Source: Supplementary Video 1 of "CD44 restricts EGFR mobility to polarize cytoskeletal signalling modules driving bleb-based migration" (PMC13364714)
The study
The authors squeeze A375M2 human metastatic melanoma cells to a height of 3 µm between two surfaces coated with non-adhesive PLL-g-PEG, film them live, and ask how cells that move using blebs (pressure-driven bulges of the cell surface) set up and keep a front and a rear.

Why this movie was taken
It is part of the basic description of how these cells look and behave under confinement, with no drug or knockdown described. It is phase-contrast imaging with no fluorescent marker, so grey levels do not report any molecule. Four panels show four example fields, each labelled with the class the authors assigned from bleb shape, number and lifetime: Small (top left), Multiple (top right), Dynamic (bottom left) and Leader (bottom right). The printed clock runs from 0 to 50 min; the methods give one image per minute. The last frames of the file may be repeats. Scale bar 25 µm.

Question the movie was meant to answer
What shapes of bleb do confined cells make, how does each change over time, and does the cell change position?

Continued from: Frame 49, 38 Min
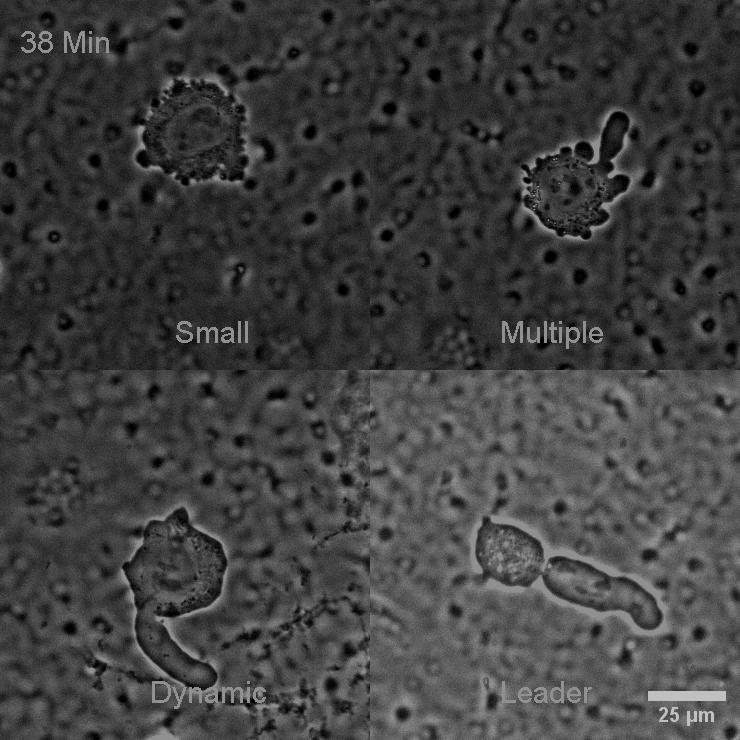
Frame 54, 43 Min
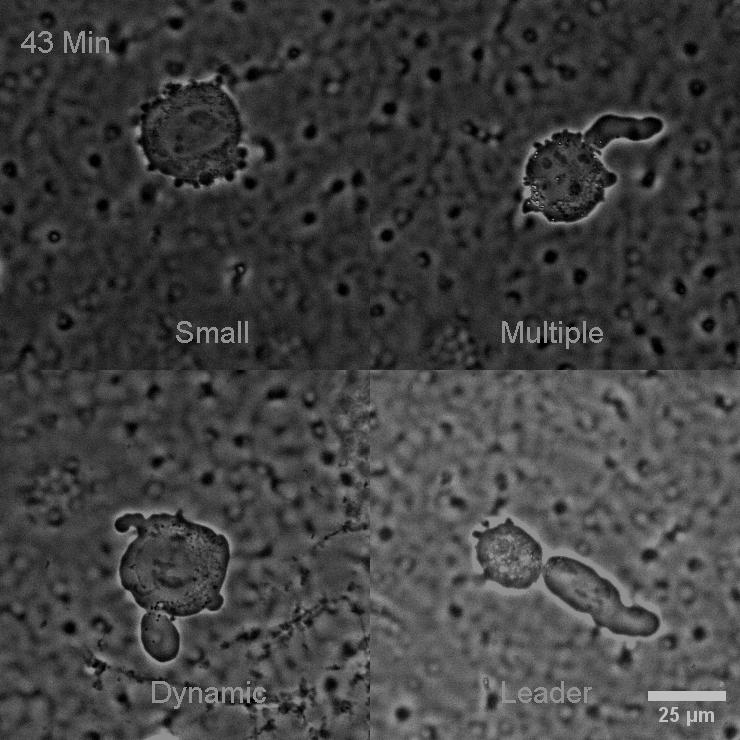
The Multiple cell again concentrates its outflow in one front, then cannot keep it straight. Its end bleb lengthens by about 14 µm within a minute as the neighbouring blebs vanish and the opposite edge smooths. This repeats the earlier link between one large outlet and quieter edges, as a drop in pressure elsewhere would produce. The front then stalls, becomes wavy and folds by 41 min as short blebs return, probably because cortex re-forms and contracts unevenly; it later unbends sideways. The body shifts about 4–5 µm toward it, mostly early, a step that stops with the outflow.

The Dynamic bleb retracts from about 30 µm to a 14 µm oval, fastest in the last two minutes, and its neck narrows. The body rounds and widens slightly, consistent with returning cytoplasm, and a hooked bleb opens on the far flank by 43 min.

The Leader tip gains about 2 µm, then retreats and turns as the proximal lobe thickens: a pause with polarity intact. The Small cell smooths one arc without travelling.

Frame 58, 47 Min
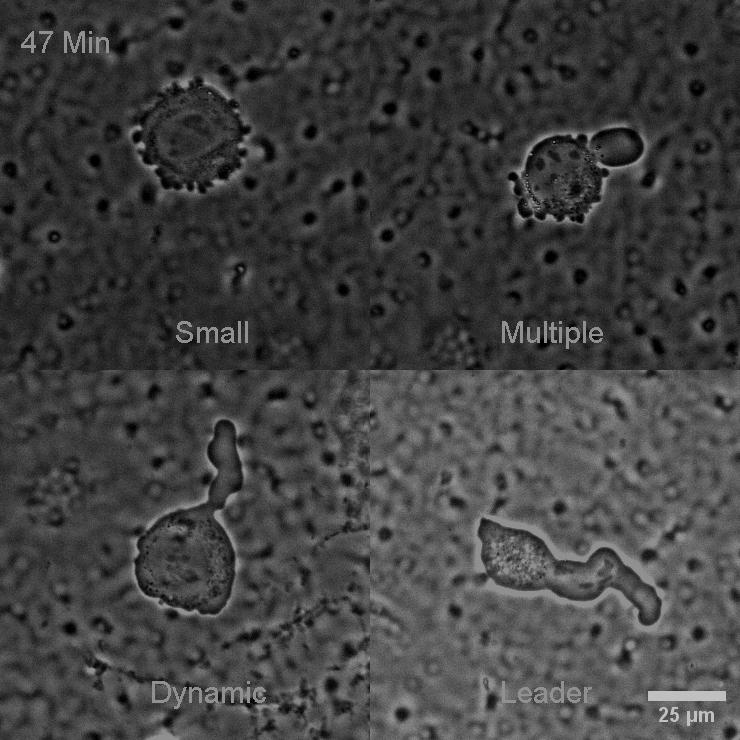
The Dynamic cell empties one front before opening another on the opposite side. Its old bleb shrinks to a knob by 45 min and is gone by 46, while the body fills to about 40 µm across and shallow bulges shift from flank to flank, as if returning cytoplasm is testing weak cortex. The hooked bleb is lost by 44 min. A cap swells opposite the old outlet at 46 min, and within the next minute a bleb about 28 µm long bursts from near it. The body narrows by 6–7 µm and its contents shift roughly 5 µm toward the bleb, strong evidence that body cytoplasm supplies it.

The Leader bleb thins and buckles into a wave, its tip swinging aside and back with no net advance. The neck widens and the rear draws to a point, probably letting some volume flow back; polarity survives.

The Multiple bleb shortens from about 25 to 17 µm and rounds as short blebs return, again linking weaker outflow to edge-wide blebbing. The Small cell re-blebs its smooth arc in place.

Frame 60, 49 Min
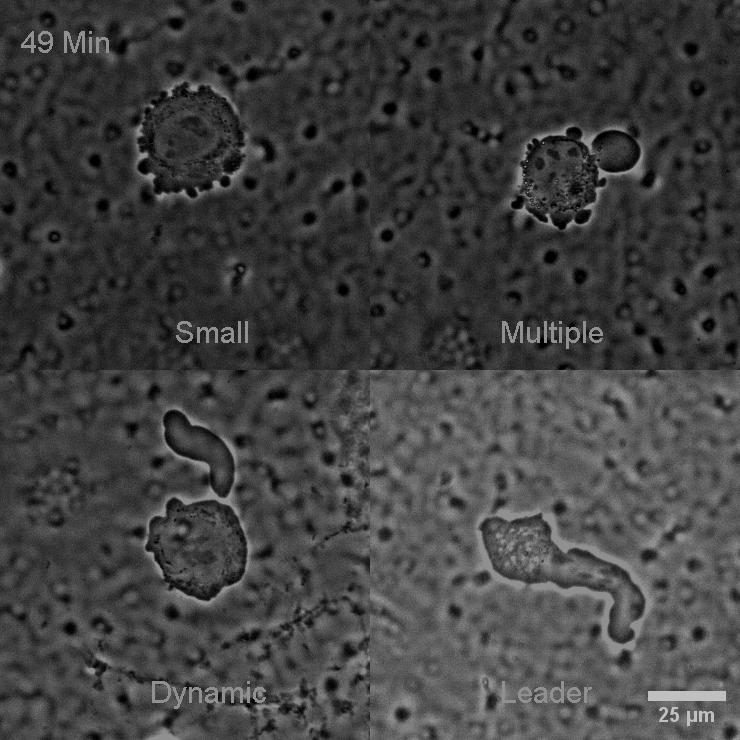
The Dynamic cell pinches off its new front, or nearly so. Cytoplasm still fills the bleb at first, adding about 8–10 µm along its curved length in one minute as the tip bends aside. Meanwhile the neck narrows to a thread, and by 49 min the bleb ends in a tapered root with no resolved link to the body. A contractile cortical ring probably closed the neck, leaving either a very thin tether or a severed fragment. The body shifts 4–5 µm toward the bleb, rear edge included, so this is a step of real displacement, though not sustained migration. New short blebs on its far corner suggest pressure is finding other outlets.

The Leader bleb loses its buckle by 48 min, then turns and withdraws its tip about 5 µm along the axis. The rear reshapes but does not advance, so polarity persists without travel.

The Multiple bleb rounds toward a sphere again, repeating its earlier compaction. The Small cell only recycles short blebs.

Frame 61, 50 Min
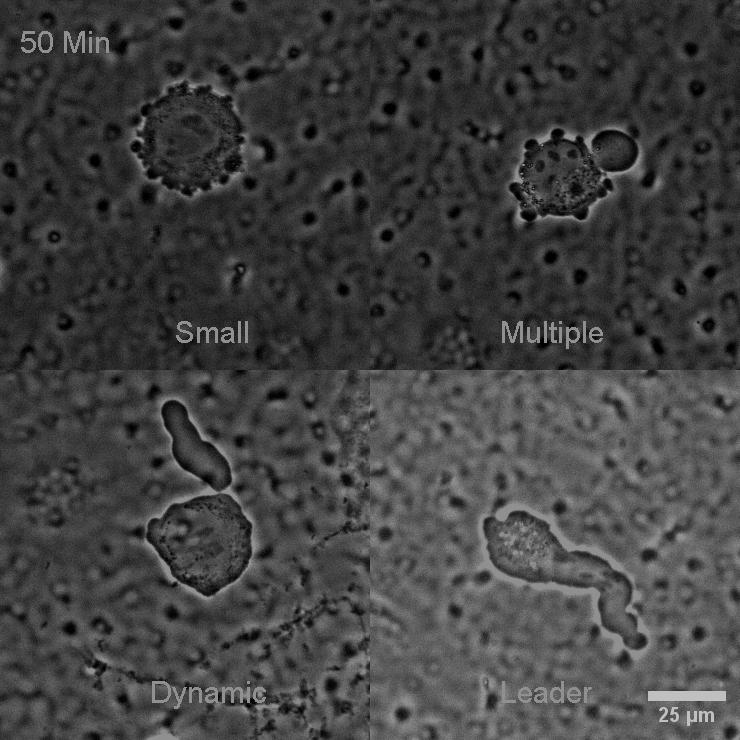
The Dynamic bleb stops filling but again meets its body. It unbends into a nearly straight rod about 32 µm long, and its broad root comes to a point exactly where the body's near edge, advancing about 2 µm, rises into a corner. A narrow bridge now crosses the halo there, much like the thread seen at 48 min. A thin tether that had dropped below resolution at 49 min would look like this; a severed fragment brought back into contact remains possible. The body's flank blebs partly smooth, weakening my suggestion that blocked outflow was opening other outlets.

The Leader cell redirects its front again: a small knob swells at the tip, probably at a new cortical weak spot, recovering several micrometres of the recent withdrawal, while the rear rounds but hardly advances.

The Multiple bleb rounds further amid edge-wide blebs, and the Small cell recycles its blebs in place. Across the 50 minutes, only the Leader cell combined a lasting front with repeated advance of its body in one direction. The Dynamic body moved in steps that changed course, and competing outlets mostly gave reshaping.

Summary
The confined cells probably use myosin II contraction of the cortex to pressurise cytoplasm, and direct it with weak spots and necks. None of these is labelled.

The Leader cell kept one bleb as its front for 50 min. In the first two minutes its granular body shrank and nucleolus-like inclusions passed into the bleb. Tip and rear then advanced unevenly, with extension at 18–20 and 32–34 min and catch-up or compaction around 14–17 min. Its neck widened into an open junction at 45–47 min. Overall, the granular body moved roughly 28 µm, about two thirds of it in the first 20 min.

The Dynamic cell extended a bleb by 9 min, withdrew it by 24, opened another at 25 and lost that by 46. It then burst a third from the opposite side at 47; that neck was unresolved at 49 but bridged again at 50. Its body wandered 15–20 µm before turning back, so many small steps added up.

The Multiple cell alternated between edge-wide blebs and one larger outlet (14, 25–29, 38–41 min), ending about 7 µm away. The Small cell recycled short blebs; it drifted about 7 µm in the first 9 min and then stayed almost in place.

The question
The movie partly answers it. It shows the bleb shapes and their changes clearly: short edge blebs renewed within minutes (Small), several rounded or elongated blebs that swell, hook and shrink (Multiple), large blebs that retract and reappear elsewhere (Dynamic: 9, 20, 25, 38, 47 min), and one persistent bleb that bends and pulses (Leader: 0–50 min). Only the Leader's body advances with lasting direction (0, 9, 20, 38, 50 min); the Dynamic body wanders and the others shift by less than about 10 µm net. Background debris moves by less than 1 µm, so stage drift does not explain these shifts.

One cell per class cannot give frequencies or typical speeds. Without markers, the movie cannot show how polarity is maintained.

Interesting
First, the Leader's nucleus probably sits inside its front: dark inclusions in a pale zone enter the bleb by 1–2 min and stay ahead of the neck, like those seen in the bodies of the other three cells. Leader blebs of A375 cells generally exclude the nucleus (PMC4522647), and a control leader cell in another video of this study has a bleb without such inclusions, so this may be a variant. Moderate confidence; test with a live DNA dye, and ask whether nuclear entry helps stabilise the front.

Second, an unresolved neck need not mean a severed bleb. The Leader's neck is hard to see at 24–26 min yet opens widely at 45–47, and the Dynamic gap at 49 is bridged at 50. Necks may be reversible contractile valves; the Leader's granular residue still hints at some shedding. Moderate confidence; test with a membrane marker and photobleaching of cytosolic GFP across the neck.

Third, the Multiple cell's edge often quietens when one outlet fills (25–26 and 38–39 min) and re-blebs as it shortens. Blebs may compete for pressure, or for membrane drawn from surface folds. Low to moderate confidence, because edge blebs still accompany a large bleb at 14 and 38 min; test by laser-ablating cortex to create an outlet while measuring membrane tension and edge blebbing.

